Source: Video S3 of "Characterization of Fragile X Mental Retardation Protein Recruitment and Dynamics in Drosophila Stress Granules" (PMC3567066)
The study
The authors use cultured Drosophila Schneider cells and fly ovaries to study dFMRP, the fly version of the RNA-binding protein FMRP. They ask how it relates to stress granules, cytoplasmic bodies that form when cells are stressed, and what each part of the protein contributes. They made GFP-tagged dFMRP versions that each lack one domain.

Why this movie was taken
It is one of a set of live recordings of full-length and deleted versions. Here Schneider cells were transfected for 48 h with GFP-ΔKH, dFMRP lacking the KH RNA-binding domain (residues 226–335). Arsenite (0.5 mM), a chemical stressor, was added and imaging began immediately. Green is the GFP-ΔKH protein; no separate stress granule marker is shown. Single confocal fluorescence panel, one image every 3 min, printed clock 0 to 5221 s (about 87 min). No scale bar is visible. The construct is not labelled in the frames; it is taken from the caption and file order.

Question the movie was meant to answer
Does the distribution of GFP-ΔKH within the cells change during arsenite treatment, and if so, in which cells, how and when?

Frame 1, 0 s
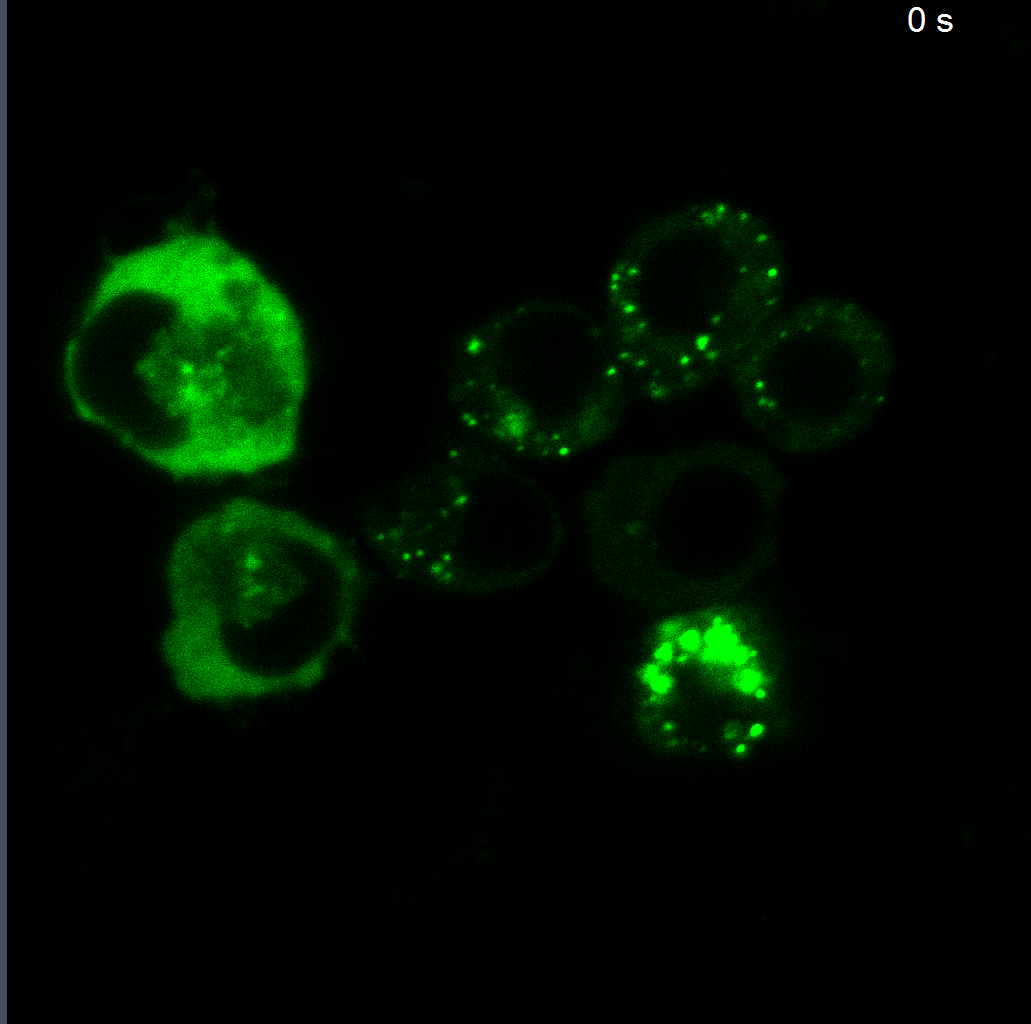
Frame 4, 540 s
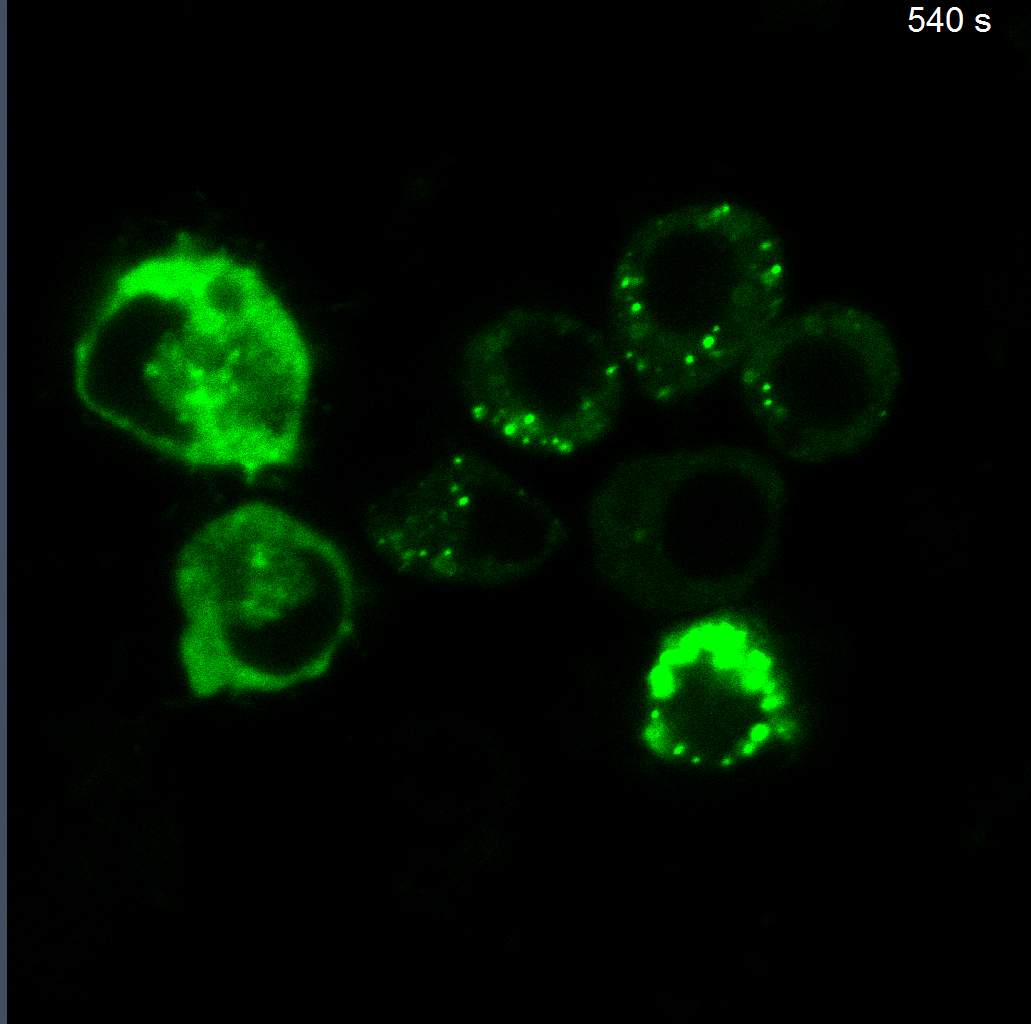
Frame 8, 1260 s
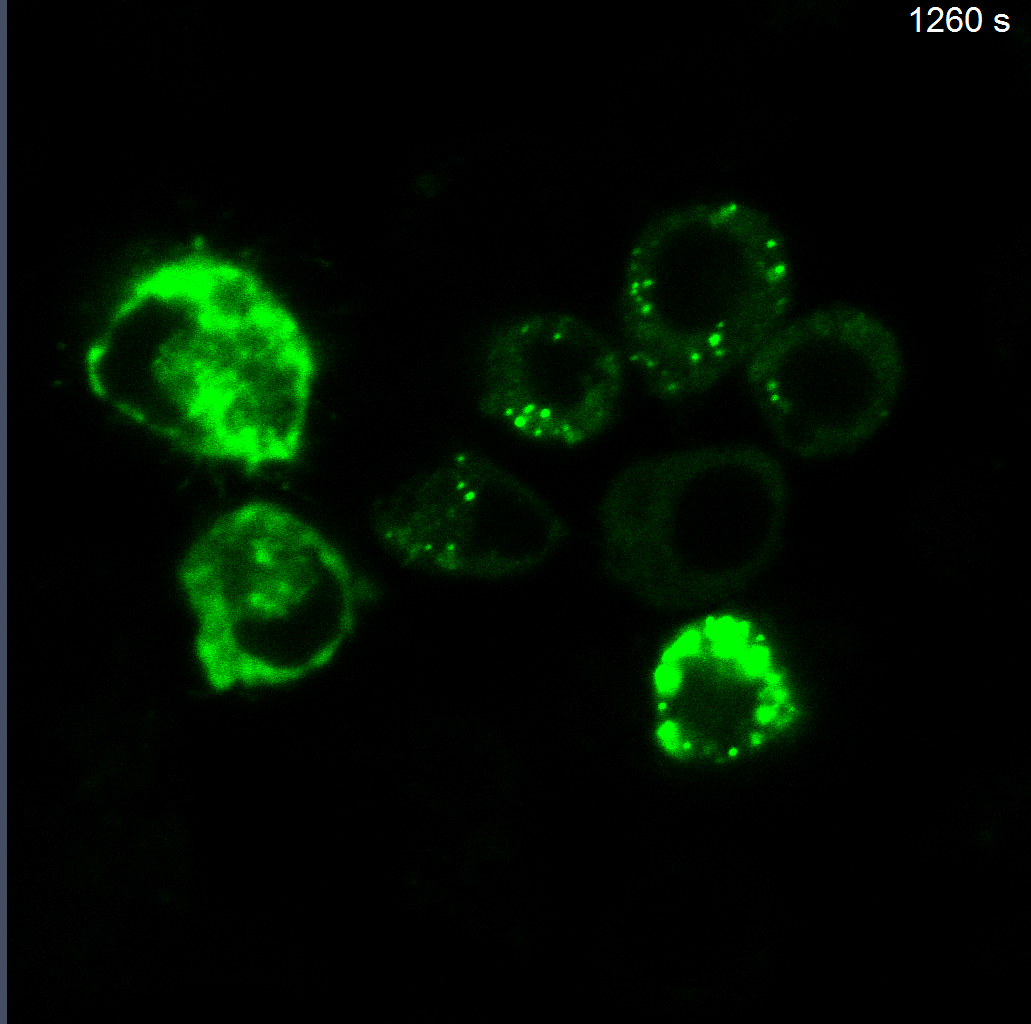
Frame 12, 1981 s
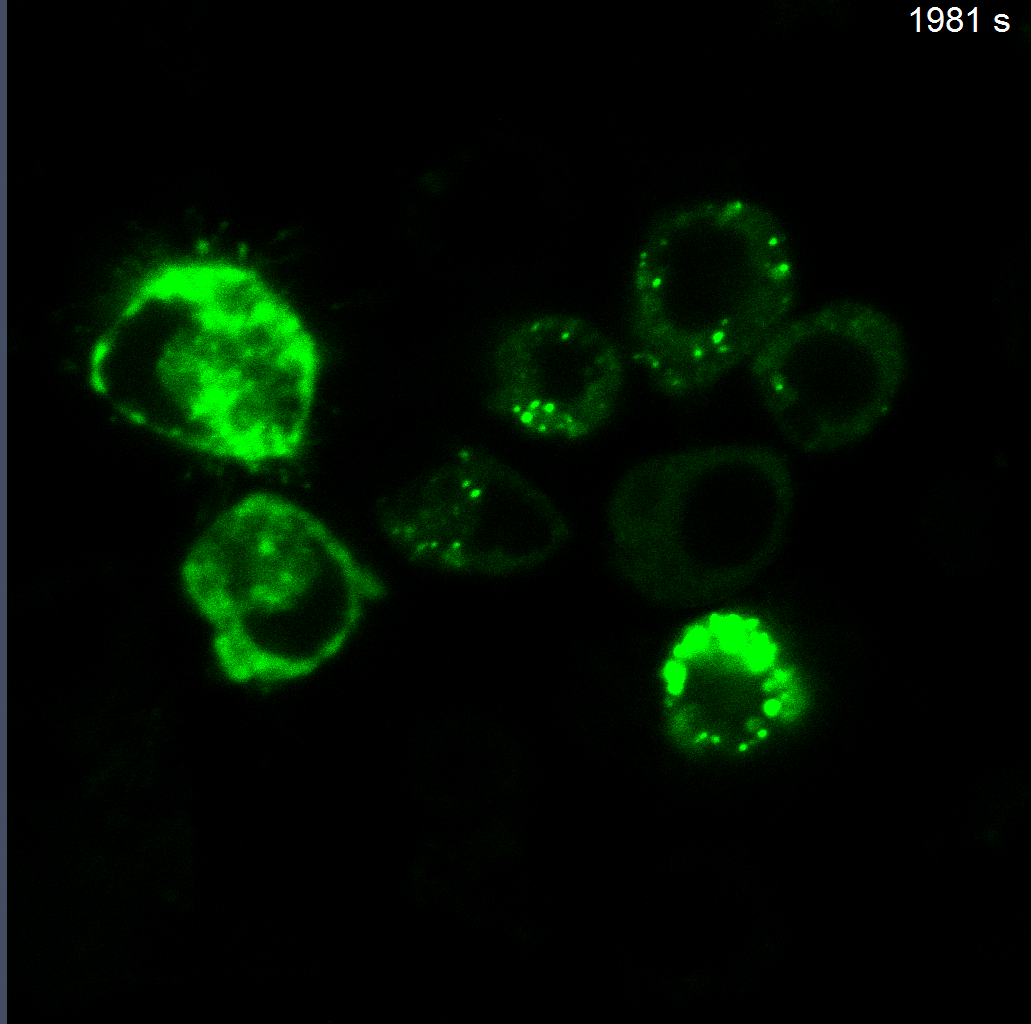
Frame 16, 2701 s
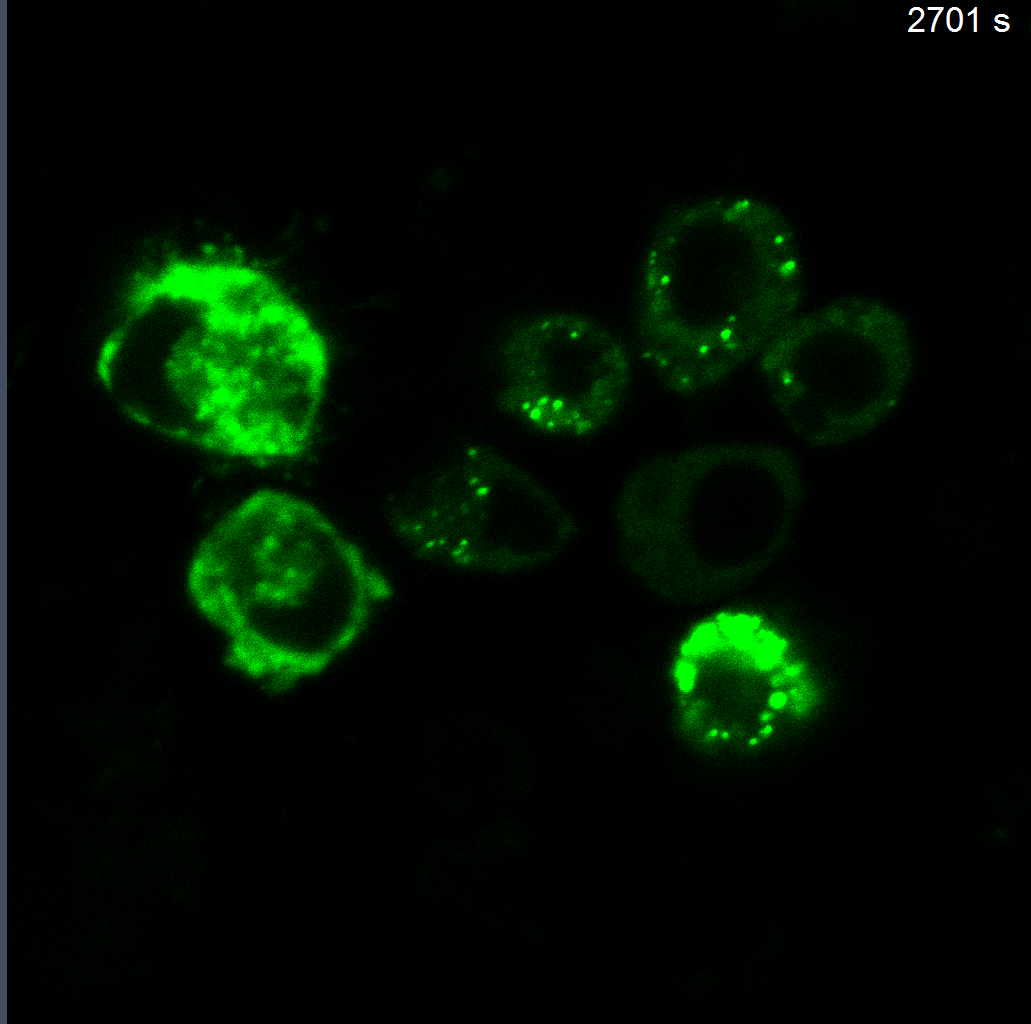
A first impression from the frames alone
Both diffuse cells share an inner patch with foci beside a large dark compartment, and it could be a nucleus containing GFP-ΔKH. Seen: from 0 s both diffuse cells have a rounded, lumpy patch with a few brighter foci, set against a large dark crescent. None of the punctate cells has this layout; they have one plain dark centre. The brightest cell's late foci (4141-5221 s) also lie in this patch. Established: FMRP proteins carry nuclear import and export signals, and the dark centre of a cell with cytoplasmic GFP is usually the nucleus. Inference: either the dark crescent is the nucleus and the patch is cytoplasm indenting it, or the dark crescent is a vacuole and the patch is the nucleus. In the second case the late foci would be nuclear bodies rather than stress granule candidates. Early continuity of the patch with the cytoplasm weakly favours the first reading.

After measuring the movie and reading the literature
Lumpy patch beside nucleus is probably ordinary cytoplasm
In two of two strongly glowing fly cells, a lumpy patch of tagged protein bulges into a dark compartment; the evidence favours cytoplasm pressing into or lying over the nucleus rather than a nucleus holding the protein, but without a DNA dye this movie cannot prove it.

The question is whether the lumpy patch beside the dark compartment in the two brightest diffuse cells is a nucleus holding GFP-delta-KH, or cytoplasm next to a nucleus. The decisive test, a DNA or lamin stain, is absent from this movie, and one image test I first relied on failed its controls.

The layout is real in 2 of 2 bright diffuse cells, from the first frame to the last. Their dark compartments are concave (solidity 0.77 and 0.75), against 0.94-0.97 in the three cleanly segmented punctate neighbours. The patch begins dimmer than the other cytoplasm (0.76 and 0.61) and lumpier.

The nuclear reading is not supported, but not excluded. The crescents are nucleus-sized (equivalent diameter 96-110 px against 88-105 px in neighbours), and neither cell shows another dark nucleus-like body. In the lower cell the patch becomes as bright as the cytoplasm at frames 4-16. By the end the outside is about as lumpy as the patch in both cells, and foci are about equally dense inside and outside, although saturation may hide outer foci in the upper cell. So the late foci are not shown to be special to the patch.

Three measurements go the other way or nowhere. The crescents are small for their cells (0.17 and 0.19 of cell area against 0.27-0.35) and slightly darker than the neighbours' centres, which a vacuole could explain. The patch's early dimness could be nuclear. And the search for a cytoplasmic film between patch and crescent is uninformative: 35-60% of patch-side rays show a peak, 52-58% in negative controls, and simulated films are not reliably detected.

A similar layout is not special to this construct: one full-length cell in S1 and one delta-RGG cell in S4 have an irregular front with foci against a crescent-like dark area, while four of four segmented delta-PP cells have compact dark centres.

The paper's Fig 5 shows another delta-KH field with DIC. Three diffuse cells have single nucleus-like dark bodies; one has a dim patch projecting in, another has abutting foci. Fixed delta-KH cells with DAPI have granules around DNA, but they are punctate. The text passages do not discuss the patch. Nearest outside work describes aggregate-like GFP-delta-KH granules in S2R+ cells; human nuclear FMRP foci need a working KH2.

I put cytoplasm indenting or overlying the nucleus at about 80%. Separately, the cytoplasm of both cells outside the patch grows lumpier (0.130 to 0.249; 0.109 to 0.172), which the paper does not mention; cell shrinkage may contribute, and the cause is untested.

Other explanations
1. Crescent is a vacuole and patch is the nucleus with GFP-delta-KH and nuclear bodies (about 11%). For: roundish patch, 0.61-0.76 of cytoplasm at first; small and slightly darker crescents; FMRP import/export signals (established; critically discussed in PMC12936046). Against: irregular edge; patch reaches cytoplasmic brightness in the lower cell; fixed delta-KH cells with DAPI show GFP granules around DNA, not filling it, but these are punctate cells, so this is weak for bright diffuse ones. The film test neither supports nor excludes it.
2. Crescent plus patch is one nucleus, with intranuclear GFP (about 5%). For: in the lower cell a circle fitted to the crescent encloses much of the patch (frame 1 radius 63 px, 58% inliers); late near-isolation. Against: early continuity with cytoplasm; fits fall to 40% inliers at frame 30; the fit failed in the upper cell in 5 of 6 frames.
3. Damaged overexpressing cells with leaky nuclei (about 3%). For: brightest diffuse cells; they shrink. Against: layout exists at 0 s and crescents stay dark.
4. Artefact (about 1%). Against: persists for 30 frames in 2 cells, and the lower cell is essentially unsaturated.

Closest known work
Nearest: PMC3567066 (source, opened): same construct and stress; Fig 5 shows a similar layout unremarked.
PMC8903291 (opened by passages): GFP-delta-KH in S2R+ cells with and without arsenite forms larger, less mobile, aggregate-like granules; same protein and stress, and no nuclear pool in the passages read.
PMC3814324 (opened by passages): human FMRP isoform 6 in Cajal bodies, abolished by KH2 mutation I304N; different species and isoform, and it argues against nuclear bodies of a KH-less protein.
PMC12936046 (opened by passages): opinion article critical of nuclear claims from overexpressed constructs.
Left as new: nothing established; only the untested possibility of a nuclear pool in bright diffuse cells.

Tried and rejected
Film test between patch and crescent: averaged profiles looked informative, but per-ray controls and simulated films show it does not discriminate; withdrawn. Circle fitting was weak (40-67% inliers; one of six upper-cell frames fitted). Segmentation failed on three cells at frame 1. The upper cell's dark mask leaked at frames 8 and 16, and those profiles were discarded. Focus counting is threshold and saturation limited. Layout unique to diffuse delta-KH cells: rejected across movies.

